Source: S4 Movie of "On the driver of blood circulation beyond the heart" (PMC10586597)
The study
The authors use the vitelline vascular network of three-day-old chick embryos (white leghorn, Hamburger-Hamilton stage 18-20), a nearly flat vessel network floating on the yolk. They stop the heart by injecting potassium chloride into it, film the vessels, and in other experiments test the effect of infrared radiation or of its reduction.

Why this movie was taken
It is part of the basic description of arteries, capillaries and veins after the heart has been stopped; this one covers the capillaries. White LED light, 6x or 10x objective, embryo kept at 37 °C in an onstage incubator. There is no fluorescent marker: red blood cells are the natural tracer, and the paper reads darker vessels as containing more of them. Single panel; printed labels mark an artery (upper right) and a vein (middle right). The printed clock runs from 14:12 to 15:54 after euthanization (read as min:s), played at 10x real speed. Scale bar 500 µm. No added infrared lamp is mentioned for this movie.

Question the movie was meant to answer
After the heart has been stopped, is there any blood movement in the capillaries between artery and vein, and if so, where and in which direction?

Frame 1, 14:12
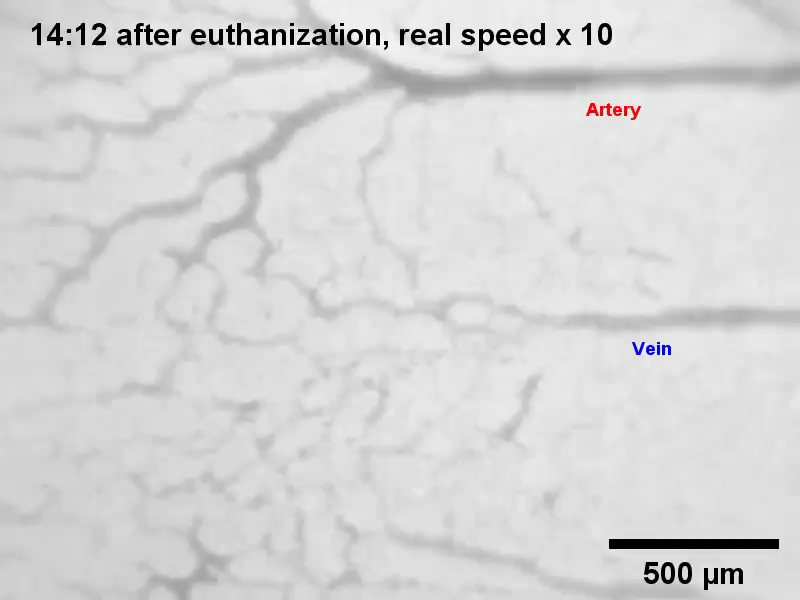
This is the yolk-sac circulation of a three-day chick embryo: an almost flat bed in which a vitelline artery branches into finer vessels, these feed a capillary mesh, and the mesh drains into a vein returning to the embryo. Normally the heart pushes blood through it, so pressure falls from artery to vein, and the red cells, still nucleated at this stage, load oxygen at the yolk-sac surface while the blood collects nutrients from the yolk. Potassium chloride has depolarised and stopped the heart. The test is whether red cells still cross the capillaries and, if so, which way. Stored pressure and wall recoil, vessel contraction, tilt, or some drive arising in the vessels themselves could each move them.

Fourteen minutes after euthanization, the network has not emptied. Red cells still darken the artery, its tapering branches and the vein, and a thin chain of vessels links the branches toward the venous root. Elsewhere the mesh is patchy, with short dark segments separated by pale gaps; those gaps probably hold plasma with few red cells, or are collapsed or out of focus. One still cannot show flow, so whether these cells are stagnant or creeping must come from later frames.

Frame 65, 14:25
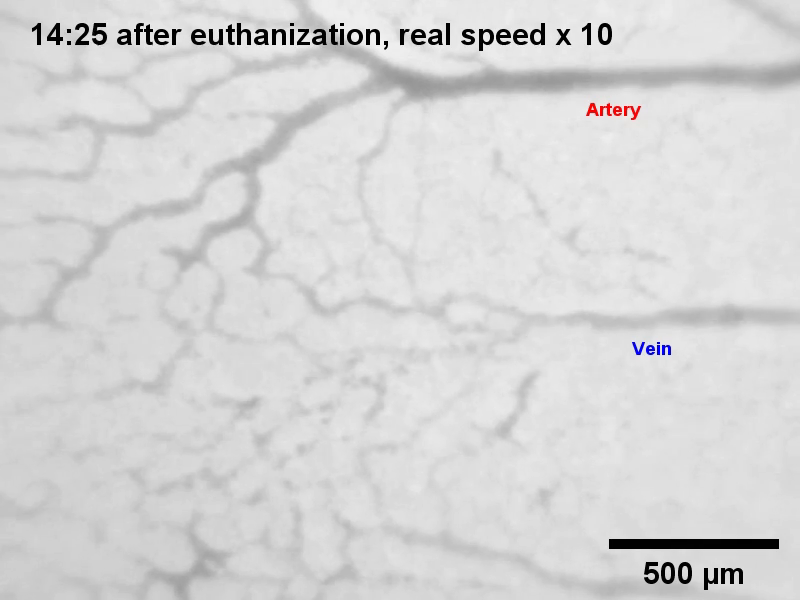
Blood is still flowing through the network after the heart has stopped, and it runs in the normal direction. Clumps of red cells and pale, plasma-rich gaps between them keep their order while they travel: out along the artery toward its branches at about 14 µm/s, down the chain of vessels and the capillary that runs directly from artery to venous root at about 15 µm/s, and along the vein toward the embryo at about 45 µm/s. A fainter parallel capillary beside the direct one carries cells to the root faster still. Converging inflow probably explains why the vein runs faster than the chain.

The mesh below the vein is also perfused: an unlabelled vessel at its lower edge feeds it, and a thin collecting vessel just below the loop carries its cells to the vein. The first stretch of vein becomes slightly paler, so its blood is getting more dilute.

Flow is selective. The isolated dark segment below the vein and the broken chain between artery and vein show no travelling cells and are probably stagnant. The artery stays full while its cells advance, so residual pressure and a drive from the vessels themselves both remain possible.

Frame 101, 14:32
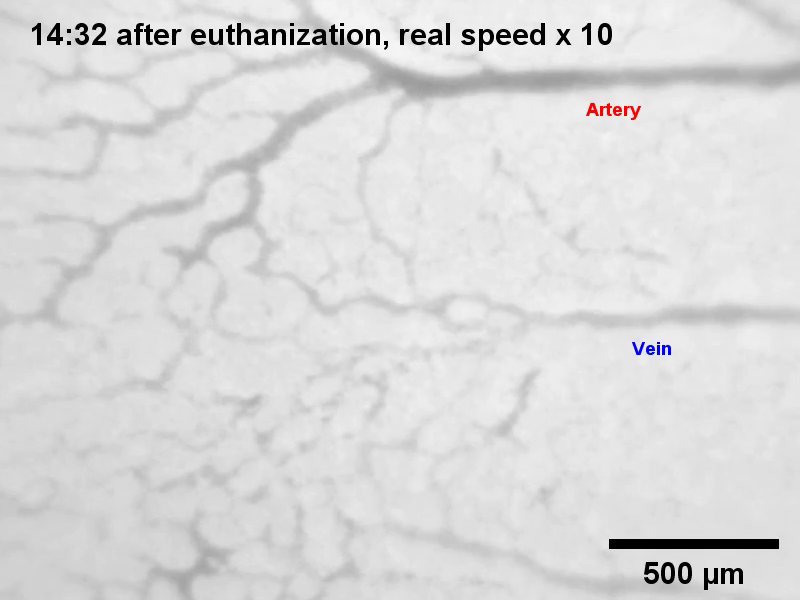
Red cells keep draining through the capillaries into the vein and on toward the embryo at an unchanged pace: about 14 µm/s in the artery, the chain and the direct capillary, and about 45 µm/s in the vein. The first stretch of vein grows paler by several percent while its clumps keep moving, so the blood arriving there carries somewhat fewer red cells. The step where this thinner stretch meets the densely filled vein stays in place, so it probably marks where the vein widens or gains inflow rather than a moving edge of packed cells.

The chain from the arterial branches stays continuously dark up to the small loop at the venous root, and both arms of the loop carry red cells. The mesh below the vein also keeps delivering cells through its collecting vessel. The isolated segment and the broken chain remain without travelling cells. The artery is moving blood toward its branches without visibly emptying, so the driving force is not identified.

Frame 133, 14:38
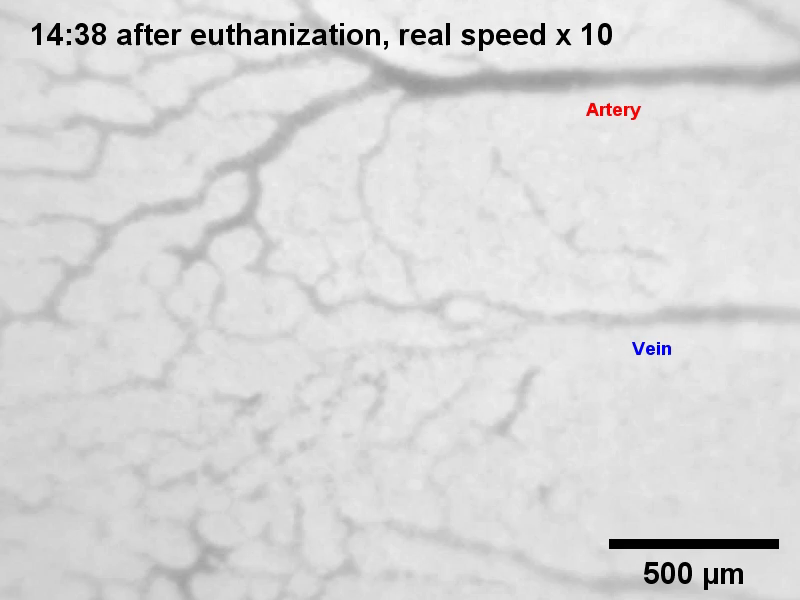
Red cells pass from the capillaries into the vein in uneven packets carried by a steady current. At about 14:34 a pale gap lies in the vein just beyond the loop, and darker blood follows within about a second; the gap is then carried on toward the embryo at roughly 50 µm/s, as other clumps and gaps are. A gap that travels with the blood argues for dilute plasma between cell-rich packets, not for the wall narrowing in one place. Red cells probably divide unevenly where vessels meet: in microchannel networks the faster branch takes a disproportionate share of cells [PMC6941945].

The artery continues to move blood toward its branches at about 11 µm/s, and the chain and direct capillary keep carrying it to the root. The vein's dense part still begins at the same place. The isolated segment and the broken chain show no travelling cells. The supply is not visibly running down over these seconds, and its driving force is still unknown.

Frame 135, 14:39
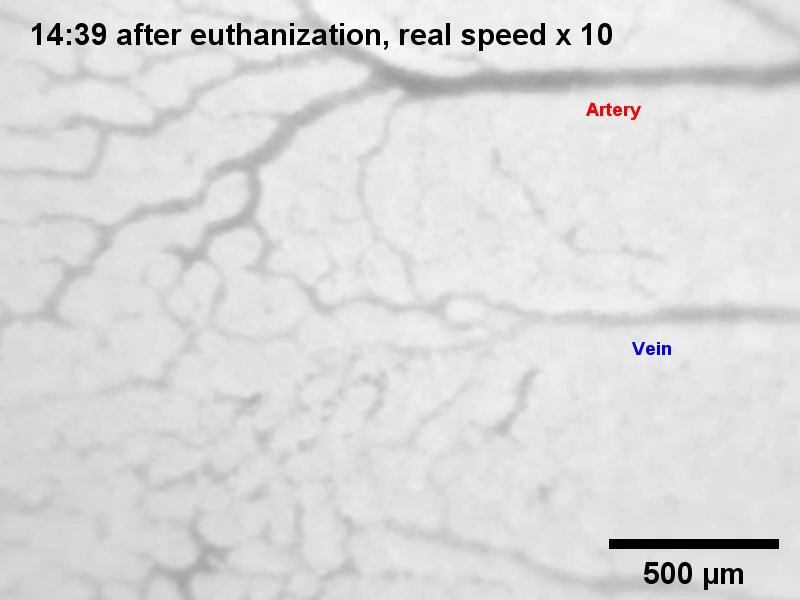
The red cells show no clear redistribution in less than half a second. The column from the loop's upper arm into the vein keeps its darkness, and the step into the denser vein stays where it was; an apparent small break at the start is no larger than the frame-to-frame change in image quality. At the pace seen just before, cells in the vein would move only about 20 µm in this time, so a lack of visible change does not mean that flow has paused.

The broken chain between artery and vein and the isolated segment below the vein keep their patterns. The artery and its branches show no loss of red cells or calibre, so nothing here separates residual pressure from a drive arising in the vessels.

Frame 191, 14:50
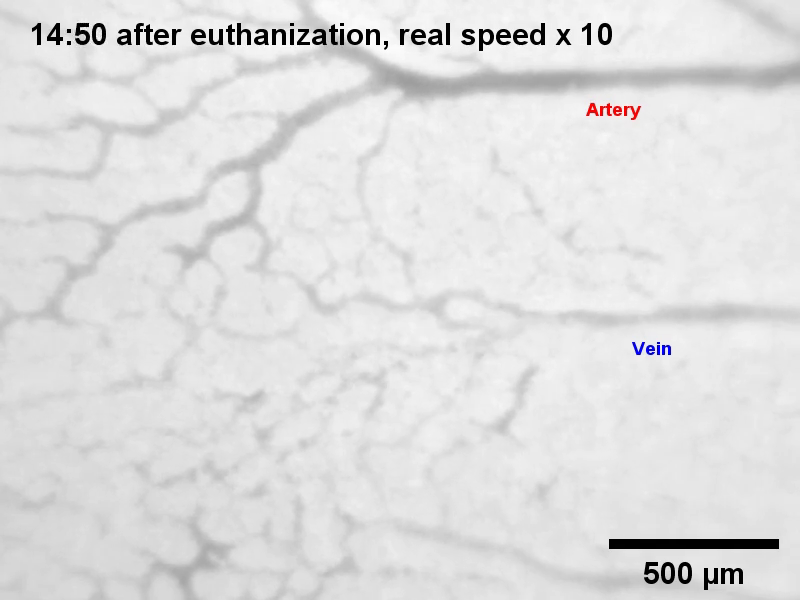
Red cells keep crossing from artery to vein, and one gap between them can be followed inside a capillary. In the direct capillary a long pale gap, about 200 µm below the artery at 14:39, moves down toward the venous root at about 20 µm/s with cell-rich blood behind it, and is well past halfway by 14:50. This shows directly that blood in a capillary is flowing from artery to vein.

In the vein, packets travel toward the embryo at about 45 µm/s. The stretch beyond the loop is palest at about 14:41-14:42 and fills again by about 14:44-14:46; since the streaks of cells move away from the loop, this refill comes from the capillaries and not by backflow from the denser vein. Both arms of the loop keep about the same red-cell content.

Arterial blood still advances toward the branches, but more slowly, at about 9 µm/s. Flow in the vessel feeding the lower mesh slows too. The isolated segment stays stagnant. The artery shows no clear emptying, so the drive is unresolved.

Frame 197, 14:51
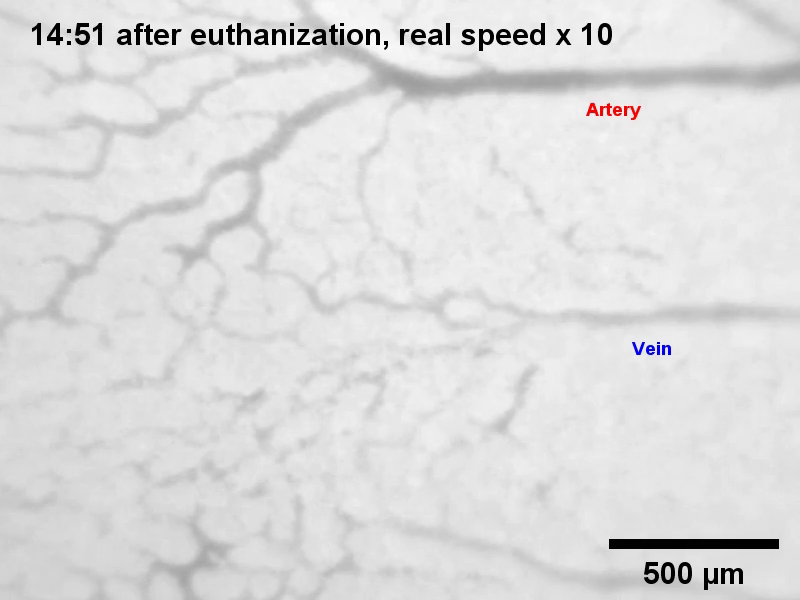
Red cells keep moving toward the embryo with no new dilute break. Over about one second the column beyond the loop holds its darkness, while clumps in the vein advance at nearly 50 µm/s and the pale gap in the direct capillary moves on toward the root at about 20 µm/s. Blood with a fairly even cell content is therefore passing through, which a single frame could mistake for standing blood.

The loop's lower arm is slightly darker, so a few more cells may be taking it, though the change is small. The cells in the chain feeding the loop also travel toward the vein. The broken chain between artery and vein and the isolated segment below the vein remain without travelling cells, and the artery remains full, leaving the driving force unresolved.

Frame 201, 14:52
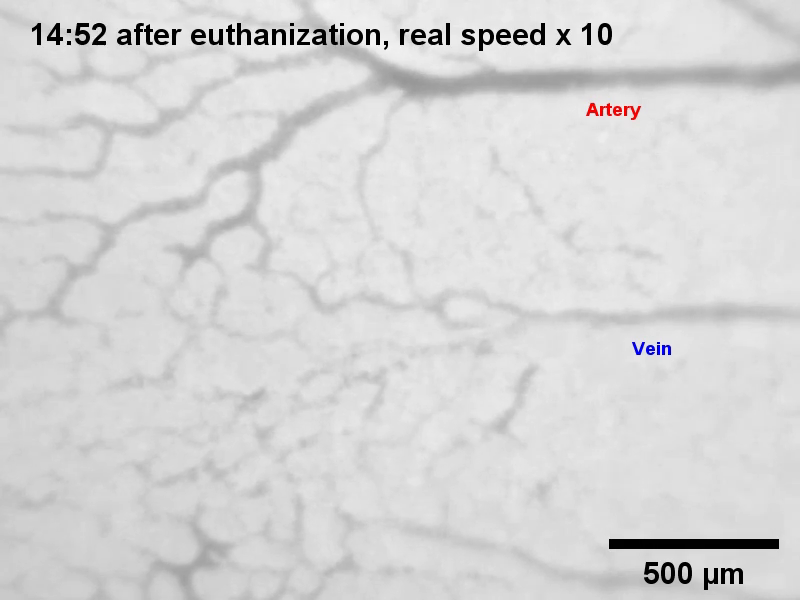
The venous root stays filled: red cells form a continuous column from the loop into the vein, and no pale break opens during this roughly one-second interval. The stretch just beyond the junction darkens slightly. The finely spaced clumps in the vein still shift toward the embryo, at about 40 µm/s, although such a short interval gives only a rough figure. A supply of evenly cell-rich blood, not a pause, is thus the better reading.

Both arms of the loop keep their content. The artery and its branches keep their calibre and filling, and the broken chain in the mesh and the isolated segment below the vein show no travelling cells, so the drive is still unresolved.

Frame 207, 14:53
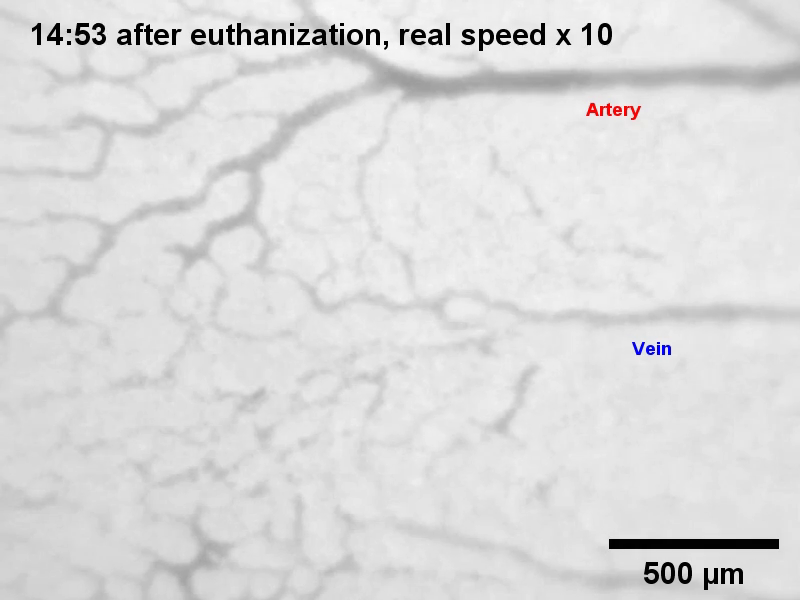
A slightly cell-rich packet passes into the first stretch of vein. The column just beyond the loop darkens by a few percent while the vein farther on does not, and the clumps travel toward the embryo at about 40 µm/s, so these cells come from the capillary side. The step into the denser vein stays where it was.

Cells also gather in the last part of the direct capillary, just before the root, which becomes darker as blood moves down it at about 20 µm/s. The loop's lower arm pales a little, so cells may be dividing less equally there, but this is close to flicker.

The broken chain in the mesh and the isolated segment below the vein carry no visible traffic, and the artery keeps its filling and calibre, so the drive remains unidentified.

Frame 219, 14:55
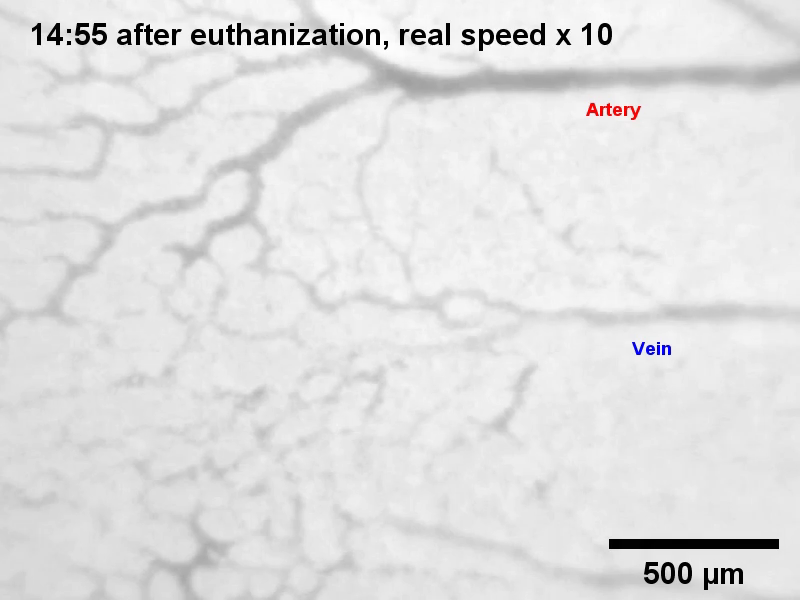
Leaner blood follows the cell-rich packet out of the capillaries. The vein just beyond the loop loses about a seventh of its contrast between 14:53 and 14:55, while clumps in it keep moving toward the embryo at nearly 50 µm/s. The step into the denser vein does not move, so no front of packed cells retreats along the vessel; at this speed blood could cover only about 120 µm in the interval.

In the direct capillary the pale gap reaches the lower end, and the cluster of cells that had gathered just before the root moves on ahead of it. Its arrival may contribute to the dilution in the vein. Both arms of the loop remain visible, and the collecting vessel of the lower mesh still delivers cells.

The isolated segment below the vein stays stagnant and the artery remains full while its blood creeps toward the branches, so the drive is still unresolved.

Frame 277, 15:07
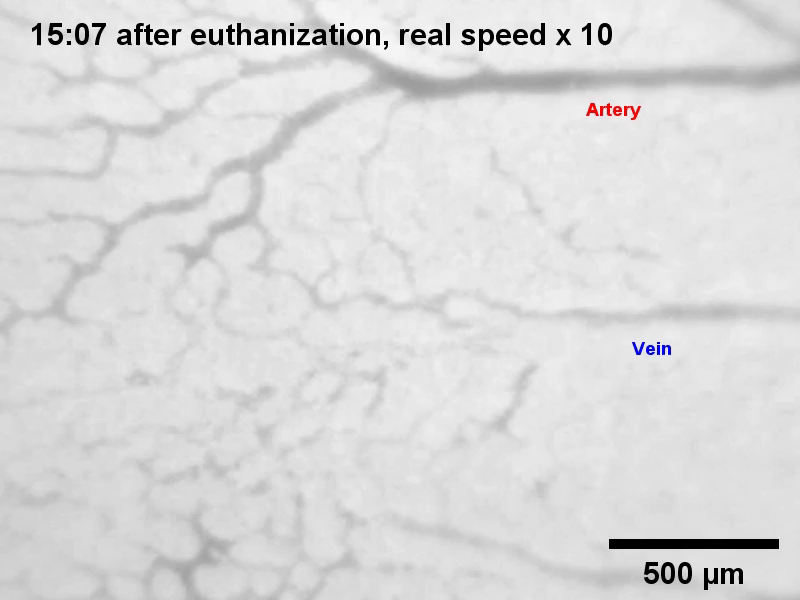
Blood still crosses from artery to vein about 15 minutes after the heart was stopped, but the network is becoming less evenly supplied. The first stretch of vein refills by about 14:57 and stays cell-rich until about 15:05, apart from a dip near 15:01, then pales by 15:07; throughout, its clumps move toward the embryo at about 45 µm/s. A second long pale gap enters the middle of the direct capillary near 14:59 and travels toward the root at about 25 µm/s, which explains why that capillary looks patchy at 15:07.

Elsewhere flow is failing. The fainter parallel capillary slows and pales, flow through the vessel feeding the lower mesh weakens, and blood in the upper arterial side branch, which had been moving away from the artery, slows almost to a standstill. Arterial blood itself advances at only about 7 µm/s. The branches keep their filling and calibre.

The whole bed has also shrunk by about 3% in both directions since 14:12, so slow tissue movement is another possible source of pressure. The drive is not identified.

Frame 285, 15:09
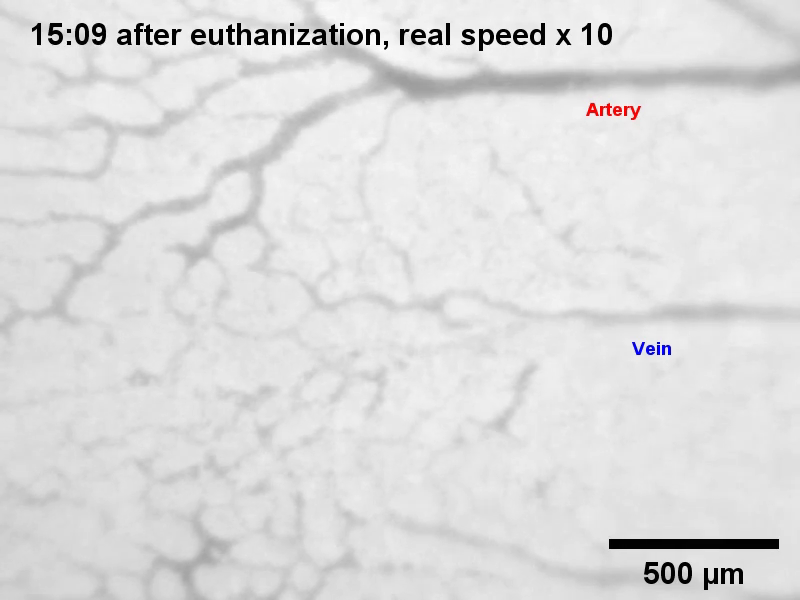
Red cells in the direct capillary are moving down toward the venous root. Its last part becomes darker from about 15:08, while its middle pales slightly, as expected when a cell-rich stretch is carried on and the long plasma-rich gap follows it. The pace is about 20 µm/s. The capillary has thus not regained an even supply; its existing cells have shifted toward the vein.

The first stretch of vein stays narrow but continuous and slightly leaner, with clumps still travelling toward the embryo at about 50 µm/s. The lower arm of the loop is faint but unchanged.

The broken chain and the isolated segment show no travelling cells and are probably stagnant. The artery neither empties nor narrows visibly over these two seconds, leaving the drive unresolved.

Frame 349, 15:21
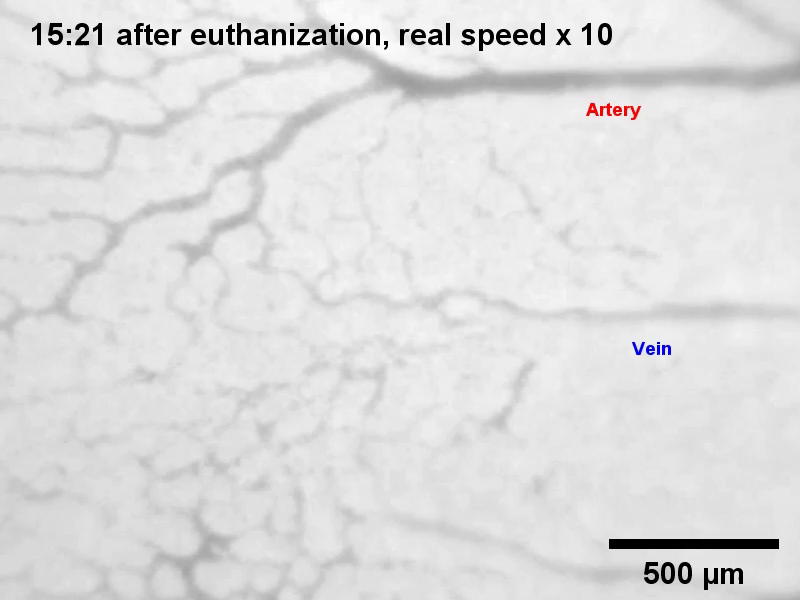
The direct capillary now flows faster but carries fewer red cells. Clumps run down it from artery to root at about 30 µm/s, roughly twice the starting pace, with longer pale stretches between them; one dark clump crosses its lower half between about 15:12 and 15:20. Its middle therefore looks mostly pale by 15:21 because it carries plasma with scattered cells, not because it has closed. Fewer cells lower the blood's resistance, which might speed the flow.

Other routes fail meanwhile. The fainter parallel capillary and the vessel feeding the lower mesh slow to about 5 µm/s, and the upper arterial side branch stands almost still. In the mesh below the root, one side of a small ring loses its cells over about ten seconds while a short arc just above it darkens by about 15:17; the collecting vessel still drains to the vein, though more slowly.

The vein keeps carrying clumps toward the embryo at about 40 µm/s and becomes leaner. The isolated segment and broken chain stay stagnant. The artery stays full with its blood advancing at about 5 µm/s; the drive is unresolved.

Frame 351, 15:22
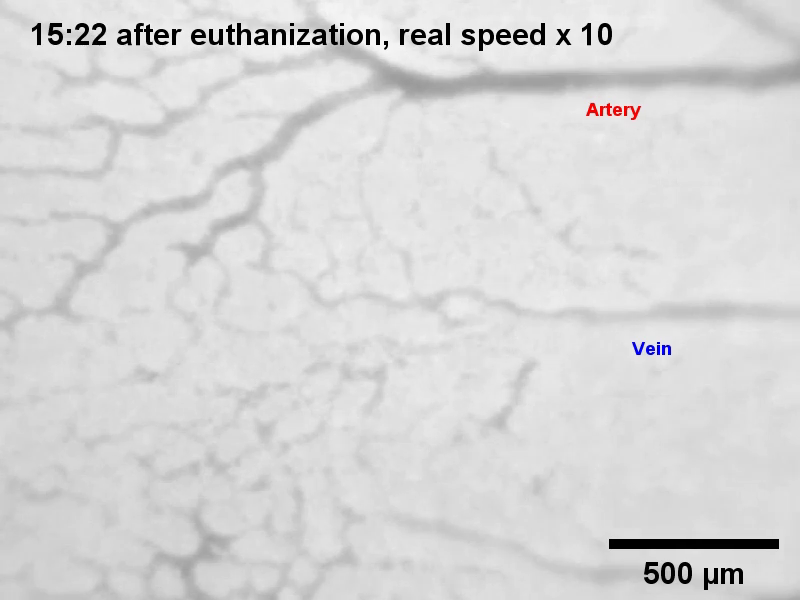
The red cells show no clear redistribution in less than half a second. The stretch of vein between the loop and the dense column keeps its darkness, and the step into the denser vein stays in place; the field dims over the same frames, which makes every vessel look darker. Small clumps in the vein shift slightly toward the embryo, in keeping with the current seen just before, but the interval is too short to give a speed.

The direct capillary from the artery remains faint. The ring in the lower mesh, the broken chain and the isolated segment keep their patterns, and the artery stays filled, so the drive remains unresolved.

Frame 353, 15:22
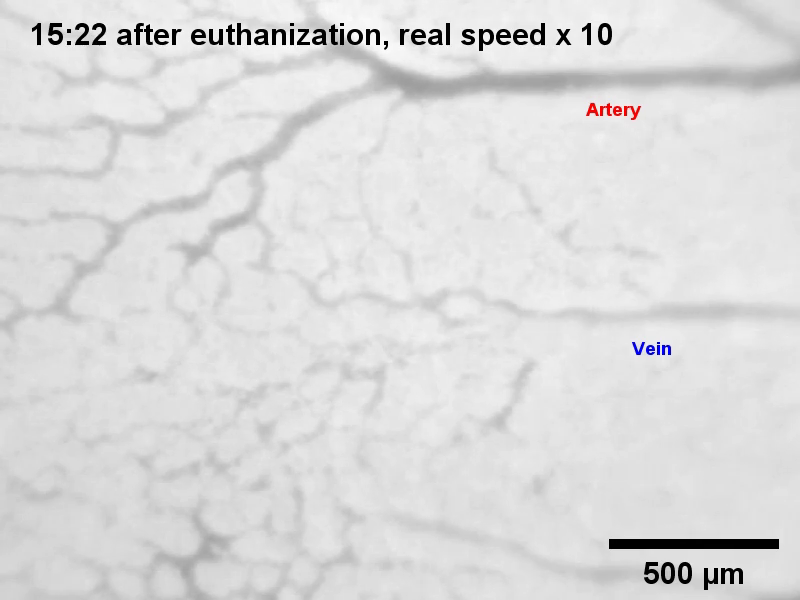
The red cells again show no clear redistribution in this interval of less than a second. The vein keeps its thin, continuous column from the loop's upper arm, and the dense column toward the embryo begins at the same place.

A stationary step does not mean that flow has stopped: at about 40 µm/s, the recent pace in the vein, cells would move only some 15 µm in this time, and blood with a steady cell content passes through without changing the vein's darkness. A step that stays put fits a place where the vein widens. The direct capillary from the artery remains faint. The isolated segment and the broken chain keep their patterns and the artery stays full, so the drive does not become clearer.

